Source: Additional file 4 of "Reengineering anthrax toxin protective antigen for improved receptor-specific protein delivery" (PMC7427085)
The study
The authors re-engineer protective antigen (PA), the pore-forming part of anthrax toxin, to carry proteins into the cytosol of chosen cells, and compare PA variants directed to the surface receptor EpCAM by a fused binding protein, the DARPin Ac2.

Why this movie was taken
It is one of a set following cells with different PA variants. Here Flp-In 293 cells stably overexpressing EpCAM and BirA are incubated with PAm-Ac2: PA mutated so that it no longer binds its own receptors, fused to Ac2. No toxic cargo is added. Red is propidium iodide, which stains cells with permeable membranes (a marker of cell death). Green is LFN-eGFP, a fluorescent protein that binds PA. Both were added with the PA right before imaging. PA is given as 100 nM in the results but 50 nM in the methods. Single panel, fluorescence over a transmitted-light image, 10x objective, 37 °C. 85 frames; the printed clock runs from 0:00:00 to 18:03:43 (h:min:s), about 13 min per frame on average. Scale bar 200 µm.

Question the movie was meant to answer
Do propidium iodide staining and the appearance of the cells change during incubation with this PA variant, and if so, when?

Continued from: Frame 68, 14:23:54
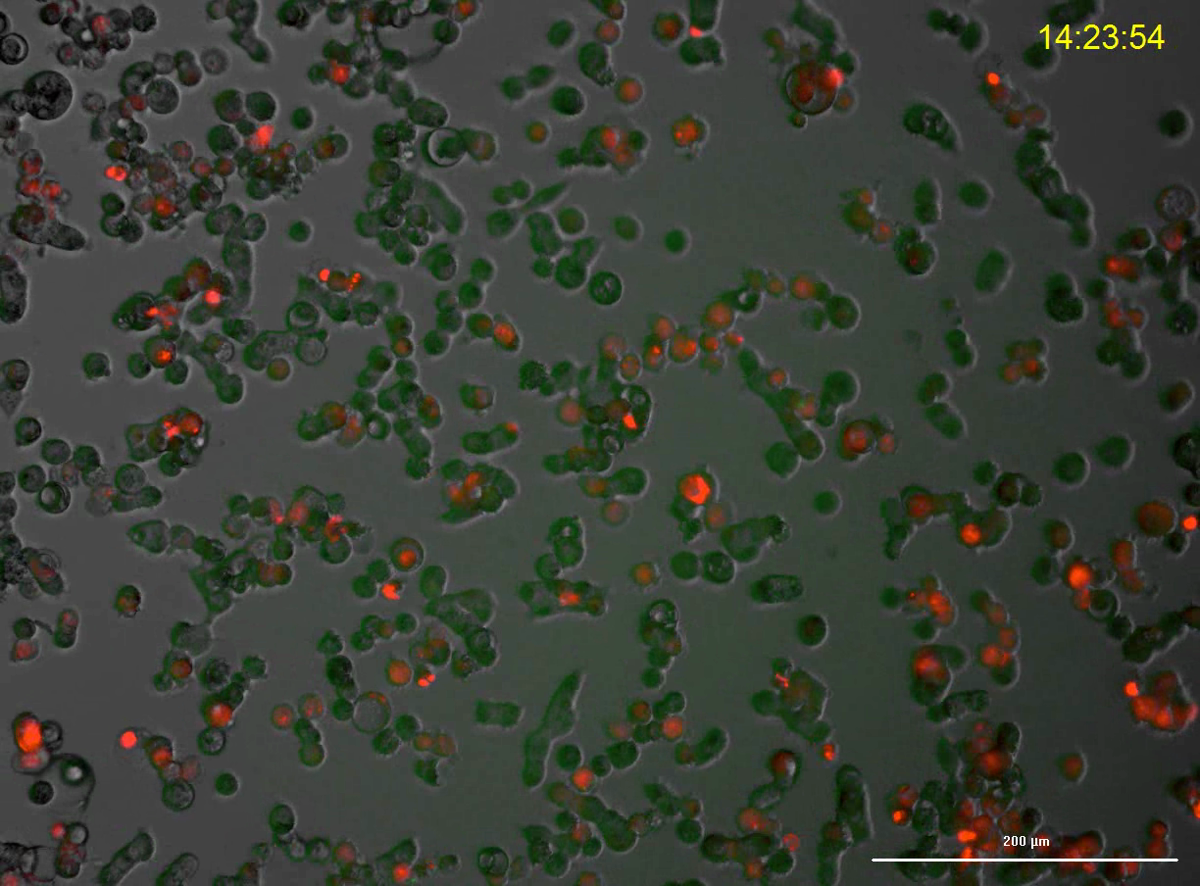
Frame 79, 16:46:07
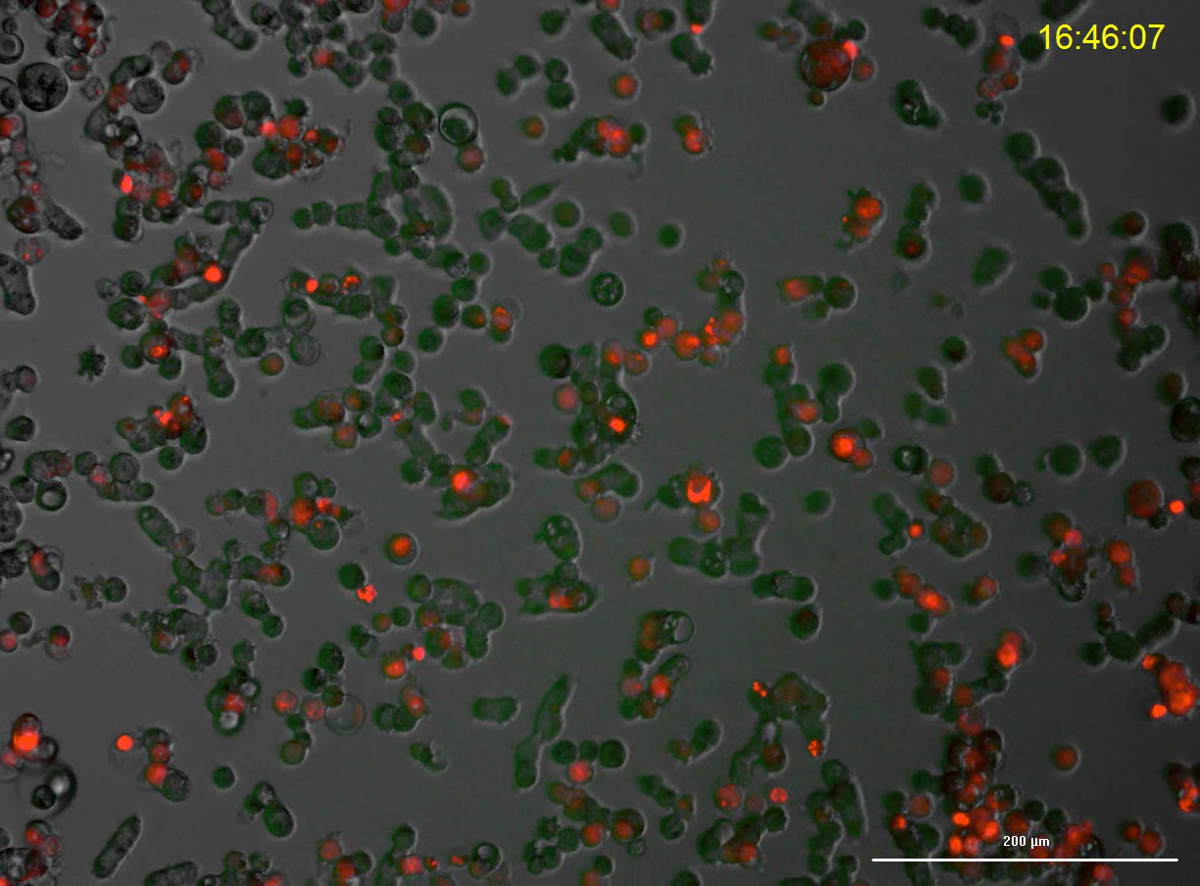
The cells continue to fail one by one, and more of the already stained ones break up. The cell with a stained core in a paler body varies in brightness as it turns or shifts in focus, but its core is compact and bright from about 15:54 while the outline stays round. This fits dye held by a condensing nucleus. In a clump left of centre, diffuse signal resolves into two compact stained bodies that persist; they merely overlap at 16:46, so they do not become one cell.

Near the sparser edge, a brightly stained cell holds together until about 15:28, then is replaced by several smaller, ragged stained bodies. It probably fragmented, though neighbours shifting over it could contribute; either way, brightness at one spot can fall without membranes resealing.

The isolated round cell stays whole but gains about a third more signal, so its leak is slow rather than stable. The long spindly cell or pair remains spread, with only one small stained spot, perhaps internalized debris, so vulnerability is very uneven. Many cells still exclude the dye. LFN-eGFP falls further in the medium, making cells stand out without resolved rims or puncta, so PA pores remain undemonstrated.

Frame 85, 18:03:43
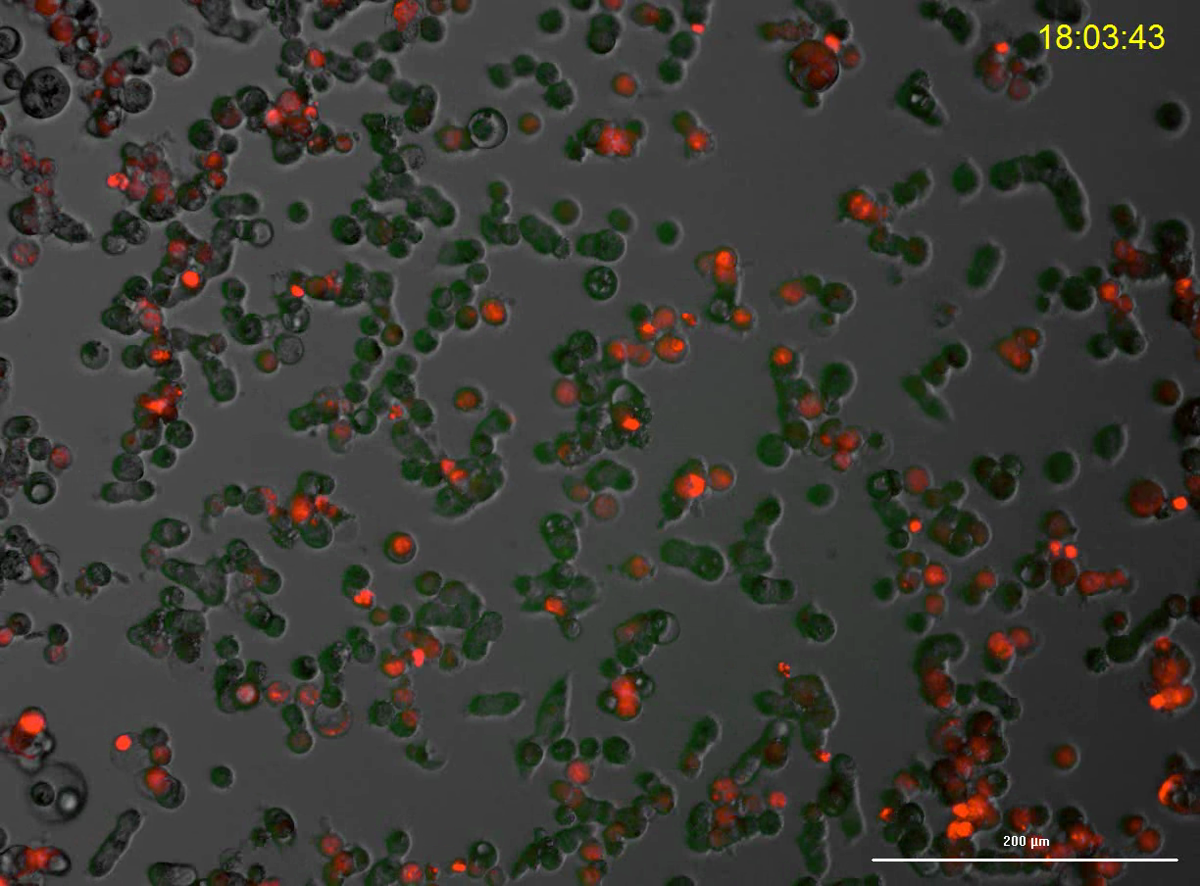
The cells end the movie still failing individually, with late-stage breakup clearer than new leakage, as the total stained area grows only slightly. The cell with the stained core looks elongated at 16:59, probably because a small stained neighbour presses against it, since both are distinct and the cell is round again by 17:11. It becomes lobed at 17:37 and is several smaller stained lobes by 17:50, some possibly from that neighbour. So a cell stained and whole for about four hours comes apart in under half an hour. Late collapse of an already permeable dying cell would explain this; pores might trigger a death programme or kill directly, and the movie cannot tell which.

A leaky string in the centre briefly links to a neighbouring pair around 17:24, then separates, so stained cells can still be carried about by attachments. The isolated round cell remains whole and still brightens slightly. The spindly cell or pair is no longer spared: one end rounds up by 17:37 with faint diffuse propidium iodide, while the other stays spread. Many other cells exclude the dye.

LFN-eGFP never resolves rims or puncta. The movie therefore shows progressive, uneven permeabilization, noticeable from about three to four hours, but cannot by itself assign it to PA pores.

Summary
PAm-Ac2 is designed to dock on EpCAM. From work on native PA, cellular proteases then clip it and the fragments assemble into a ring, which endosomal acid converts into a channel. LFN-eGFP can bind this assembly but carries no toxic enzyme, and it is reported to be too stable to unfold and pass the channel, so it stays trapped in endosomes (PMC8401532). Any damage would not come from a toxic cargo.

At 0:00 about twenty bodies are propidium iodide-positive among several hundred cells, and through 2:34 the rest stay almost entirely closed to the dye. From about 3–4 h scattered cells take it up faintly, first mainly on the sparser side and by 7:18 also in crowded areas. By 9:40 many cells are partly stained, and some clusters carry pale blisters. Most leaks deepen over hours, though at least one cell rounds and stains within 13 minutes. From about 13 h some stained cells fragment. Cells round up, and chains break and re-form. Death is staggered: many cells still exclude dye at the end, and LFN-eGFP never resolves rims or puncta.

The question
Yes, both change. Total stained area is near its baseline at 2:34, about double by 4:56, about sevenfold by 9:40 and about thirteenfold at 18:03, with growth slowing after about 12 h. The onset, about 3–4 h, is approximate because early staining is dim. Appearance changes more gradually: large clear compartments are more noticeable by 2:34, blisters and rounding by 7:18–9:40, and fragmentation from about 13 h.

This panel has no control, but the companion movie of the same cells with PAwt-sANTXR-Ac2, which carries a receptor domain, has the same timing and a similar fading of LFN-eGFP in the medium. There stained area rises less than twofold after 2:34, so neither fading nor imaging alone explains the rise here. In that companion LFN-eGFP gathers into bright spots inside cells, which this magnification therefore can show; their absence here suggests little build-up in endosomes. Later papers say the receptor domain stabilizes the prepore, prevents lysis (PMC10192448) and avoids premature pores in the plasma membrane (PMC8401532). Surface pores are thus a well-supported explanation, but this movie does not show them. The two proteins also differ in the PA mutation, and each movie is one field. With PAm-sANTXR-Ac2, filmed at higher magnification, many cells are still spread at 9 h but have rounded by 21 h, so the receptor domain on mutated PA does not prevent late changes.

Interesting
1. Some cells leak slowly for many hours. An isolated round cell is unstained at 4 h, faint by about 5–6 h, and brightens about threefold between 9 and 18 h while staying whole. It may carry small leaks partly offset by repair, though endocytosed dye is possible. High confidence in the slow rise, low in the cause. Test: confocal imaging with dyes of different sizes, with and without extracellular calcium, which membrane repair needs.

2. Vulnerability differs greatly between neighbours; a long spindly cell or pair stays spread and almost unstained until about 17:30, when one end rounds and stains faintly. Unequal EpCAM, PA processing or health could explain this. High confidence in the variation, low in the cause. Test: label surface EpCAM live and relate its level to time of staining, with a furin inhibitor and an oligomerization-defective PA.

3. Large clear compartments and long-lasting blisters accompany the leakage. They could be swollen endosomes or osmotically lifted membrane, but cell-in-cell structures look similar. Similar clear compartments also occur in the PAwt-sANTXR-Ac2 companion, where few cells stain, so they need not mark lethal pores. Moderate confidence that they increase, low in their identity. Test: membrane and endosome markers, blocking endosomal acidification with bafilomycin, and osmotic protection with large polymers.

